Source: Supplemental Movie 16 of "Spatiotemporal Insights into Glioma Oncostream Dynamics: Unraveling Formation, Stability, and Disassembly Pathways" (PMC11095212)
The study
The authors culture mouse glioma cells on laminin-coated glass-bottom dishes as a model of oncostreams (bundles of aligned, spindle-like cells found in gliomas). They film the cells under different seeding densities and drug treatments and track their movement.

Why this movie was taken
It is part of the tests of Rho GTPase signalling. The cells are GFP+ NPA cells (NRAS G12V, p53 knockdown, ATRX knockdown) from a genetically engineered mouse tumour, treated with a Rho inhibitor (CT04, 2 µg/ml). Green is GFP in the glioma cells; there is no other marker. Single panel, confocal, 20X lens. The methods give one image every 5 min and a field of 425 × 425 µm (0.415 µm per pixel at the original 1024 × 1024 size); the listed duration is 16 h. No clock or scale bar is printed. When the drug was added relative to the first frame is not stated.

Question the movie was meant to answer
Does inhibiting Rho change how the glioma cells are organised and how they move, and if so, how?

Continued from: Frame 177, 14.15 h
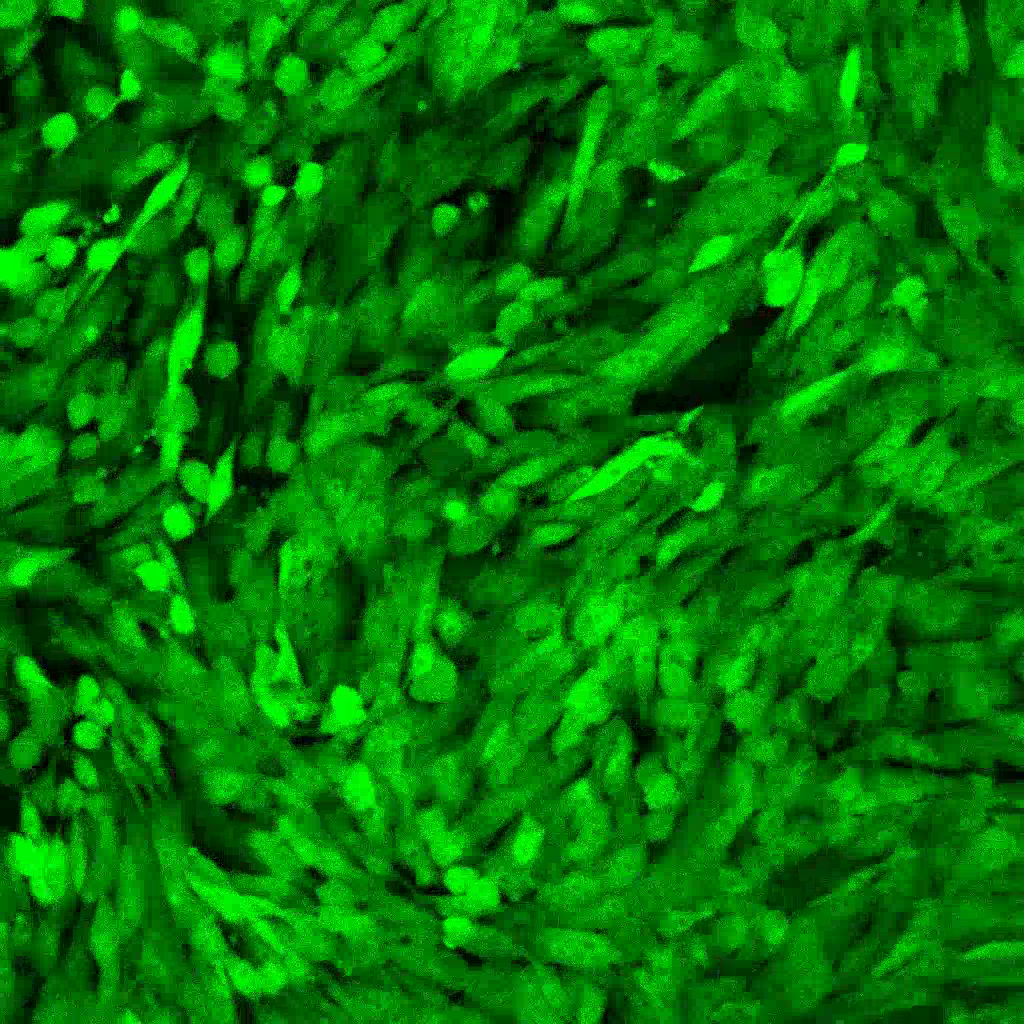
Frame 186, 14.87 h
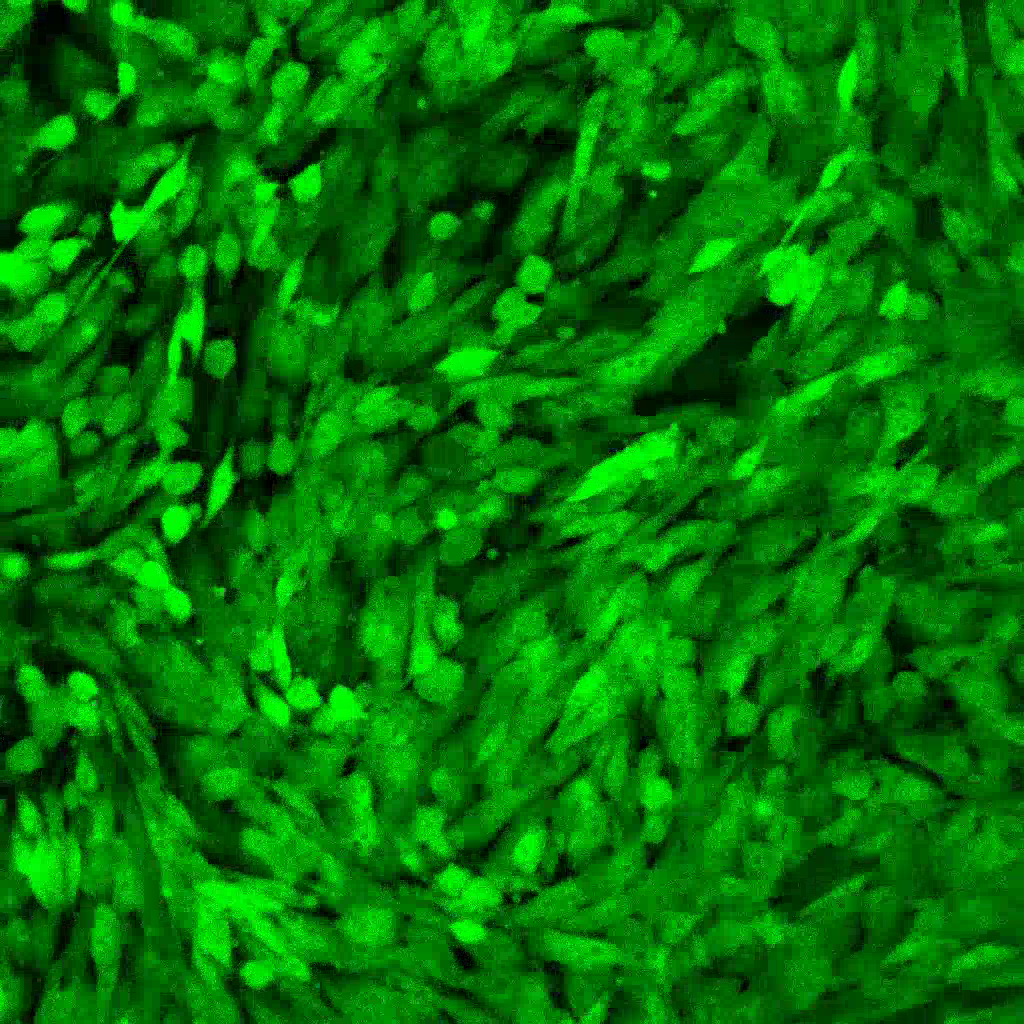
The glioma sheet keeps its streams while rounded members in the steep flank go different ways. Low in this flank, the lower cell of a round cluster turns lumpy and holed by about 14.5 h and is no longer a distinct round body by 14.71 h, while the upper members stay compact. It could be breaking up, flattening among its neighbours or leaving focus. The slender cells beside it were already there before it changed; they become longer and sharper along the stream, so alignment there can tighten even as a neighbour is lost from view. The sphere at the foot of the column stays round.

At the domain boundary, the triangular remnant resolves into an upright spindle, a smooth ovoid by about 14.5 h and a bright compact body by 14.8 h. Overlapping cells separating now seem more likely than one cell left by retraction; no preceding sphere supports division.

In the main stream, two rounded cells become distinct beside the central spindle. Rounding continues next to well-aligned cells, without showing how much Rho activity remains.

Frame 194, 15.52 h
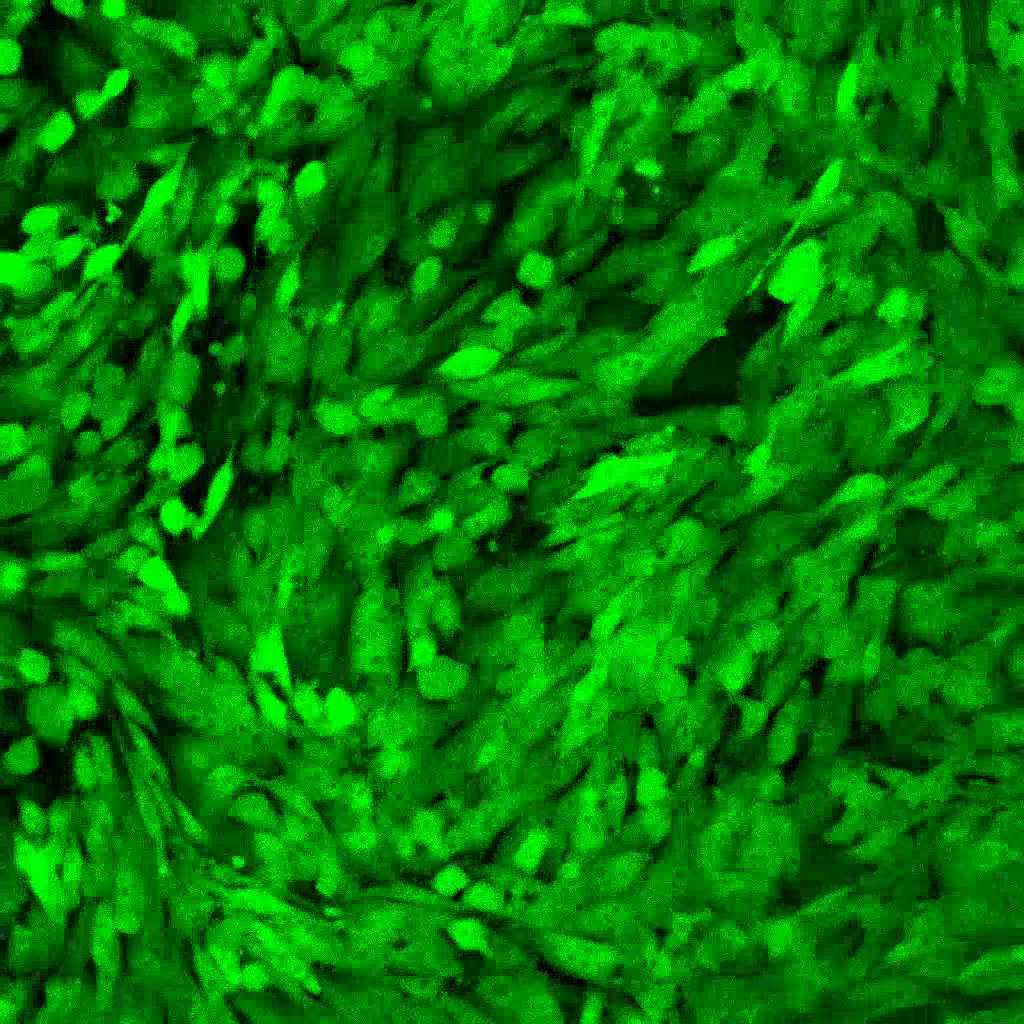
The glioma sheet keeps its streams, but a rounded cell in the steep flank breaks apart, so not every rounded cell re-spreads. Within the dark space beside the column, it stays smooth until about 15.28 h, turns lumpy by 15.44 h and is reduced to small, dim fragments by 15.52 h. Apoptotic blebbing and break-up probably explain this better than focus loss. It could use caspase-cleaved ROCK1, so it says little about Rho inhibition, and one death cannot be assigned to the drug.

At the upper edge of this flank, an angular bright cell becomes a smooth compact body by 15.12 h, leaving a cluster of fragments. The body then elongates along the stream axis; either it shed a process or an overlapping neighbour died. A gap opens near the top of the column by about 15.2 h as neighbours draw apart.

Alignment therefore outlasts local cell loss, though without an untreated control this movie cannot show whether Rho inhibition altered it.

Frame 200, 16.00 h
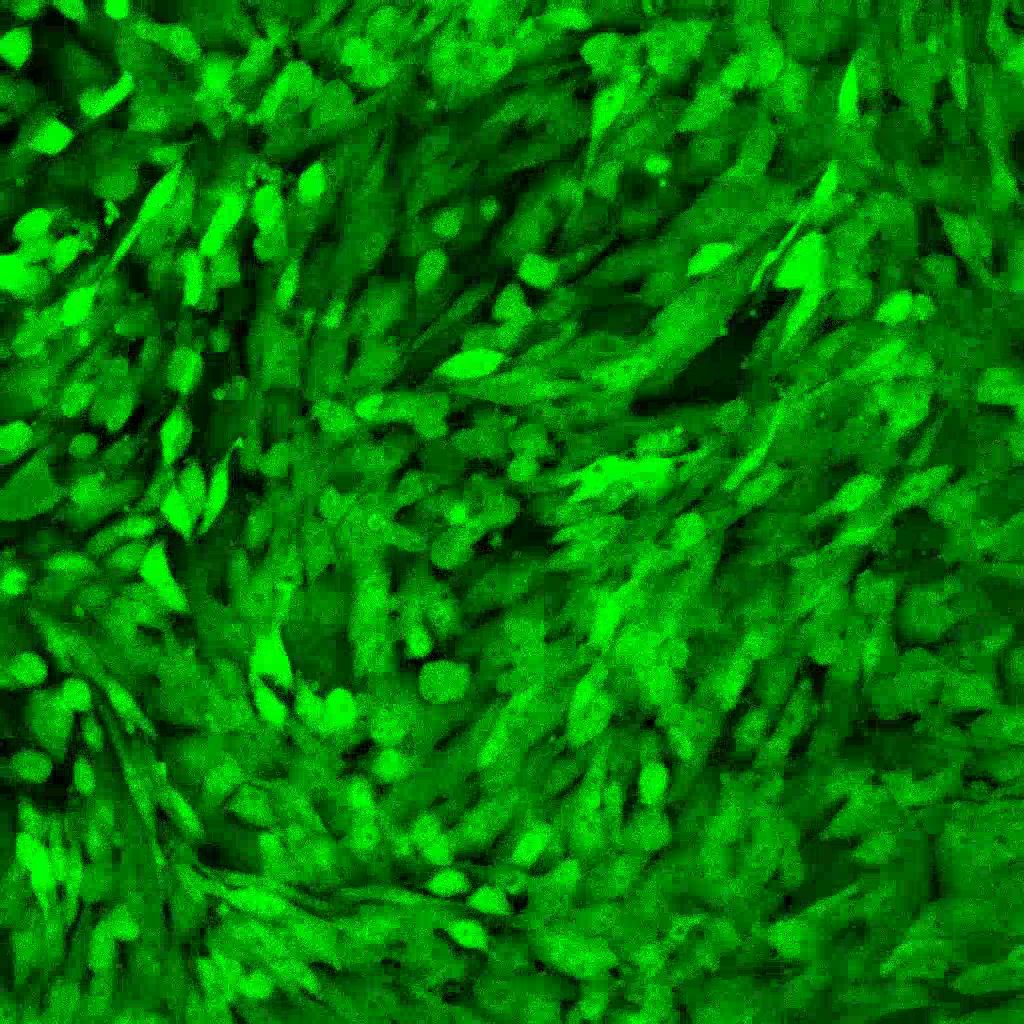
The glioma sheet ends with its stream directions recognisable but its local order loosened. About three quarters of the initially ordered area still points within 20° of its starting axis, while the local alignment index has fallen from about 0.41 to 0.32 and more of the brighter, separable cells are short or round. Domains therefore outlast the tight parallel packing inside them.

The steep-flank column comes apart and its members re-form as separate spindles. The sphere at its foot becomes lumpy by 15.76 h and pointed by 16.00 h, so it re-spreads after all. Above it, one elongated outline splits between 15.68 and 15.76 h: a tapered cell stays behind while an ovoid settles against the re-spreading cell. Separation of overlapping neighbours explains this more simply than division. The dead cell's fragments persist, suggesting incomplete clearance.

At the upper edge of this flank, a compact cell slides about 15–20 µm along the stream axis, mostly after 15.76 h, while the spindle behind it keeps a long tapered end. Its aligned neighbours probably guide this movement.

Weakened contractility, crowding, death and focus drift could each loosen the packing, and with no Rho readout CT04's share stays unresolved.

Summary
Glioma cells on laminin form oncostream-like domains, probably through steric alignment, guidance by neighbours and integrin traction. At 0.00 h, long spindles lie parallel in a near-confluent sheet. Stream directions then hold: at 16.00 h about three quarters of the initially ordered area still points within 20° of its starting axis. Order inside the domains loosens instead. A local alignment index falls from about 0.41 to 0.35 within 4 h and ends near 0.32, and the share of compact objects among the brighter, separable cells rises from roughly one fifth to more than one third.

Members slide, overlap, part, retract and re-spread within this frame. Several apparent splittings are neighbours that had overlapped, such as the main-stream pair (2.6–4.7 h) and the boundary spindles (by 6.4 h). From about 9.3 to 11.8 h, cells in the steep flank crawl together into an end-to-end chain, which withdraws by 12.5 h, extends again by 13.35 h and comes apart by 16.00 h. Some rounded cells recover; others fragment (4.1–5.2, 5.9–6.4, 12.9–13.1 and 15.3–15.5 h), probably by apoptosis. GFP shows cell shape, not Rho activity.

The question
The movie answers this partly. If CT04 was active, inhibiting Rho did not erase stream direction, stop movement or abolish retraction, but it went with looser, rounder packing. The untreated movie of the companion activator experiment (Supplemental Movie 14) gives some comparison. There the alignment index stays near 0.49 for about 11 h and falls to 0.41 only at the end, the compact share hardly changes, and typical local motion is about 4–5 µm/h against a steady 3.5 µm/h here. Motion favours the local cell axis in both, slightly less here (about 1.9-fold against 2.2). In the Rho-activator movie (Supplemental Movie 15), cells round up, alignment falls to about 0.13 and motion fades. So Rho activation dismantles the streams, while Rho inhibition leaves them standing with modestly weaker order and slower motion.

These are single fields that started differently and were displayed differently, the control also loosens late, and motion was measured by image flow rather than cell tracking. CT04 therefore cannot be named as the cause. Drug timing matters too: C3 modified RhoA fully within 2 h in macrophages but only began to after 6 h in a neuronal line (PMC4344630), so residual Rho activity remains possible. Replicates, confirmed Rho inhibition and cell tracking would settle it.

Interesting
1. A dark space lies along the main-stream axis from the first hours, clear by 2.57 h. It covers roughly 250–550 µm² until 10.4 h, then grows to about 900–1000 µm² by 12.5 h and does not close. Its growth begins as a long link between two spindles beside it is lost (10.5–10.6 h), so that link may have held the edge; a dim or GFP-negative cell could occupy the space. Moderate confidence in the timing, low on cause. Test with a membrane dye, z-stacks and traction imaging, with and without CT04.

2. The crawling cell in the steep flank draws out a thin tail, roughly 40 µm long at 9.73 h, that takes over half an hour to withdraw (gone by 10.37 h). Slow tail retraction is expected when Rho–myosin contraction is weak, but this is one cell. Low confidence. Test by measuring tail length and lifetime in treated and untreated fields, with a Rho biosensor.

3. A bright main-stream cell carries a sharp dark spot that keeps its 4–5 µm size from about 3.9 to 9.7 h. It could be a macropinosome or vacuole, which oncogenic Ras can favour in other cancers (PMC7851083), or a nucleolus. Low confidence. Test with a nuclear dye, fluorescent dextran and lysosomal dyes.

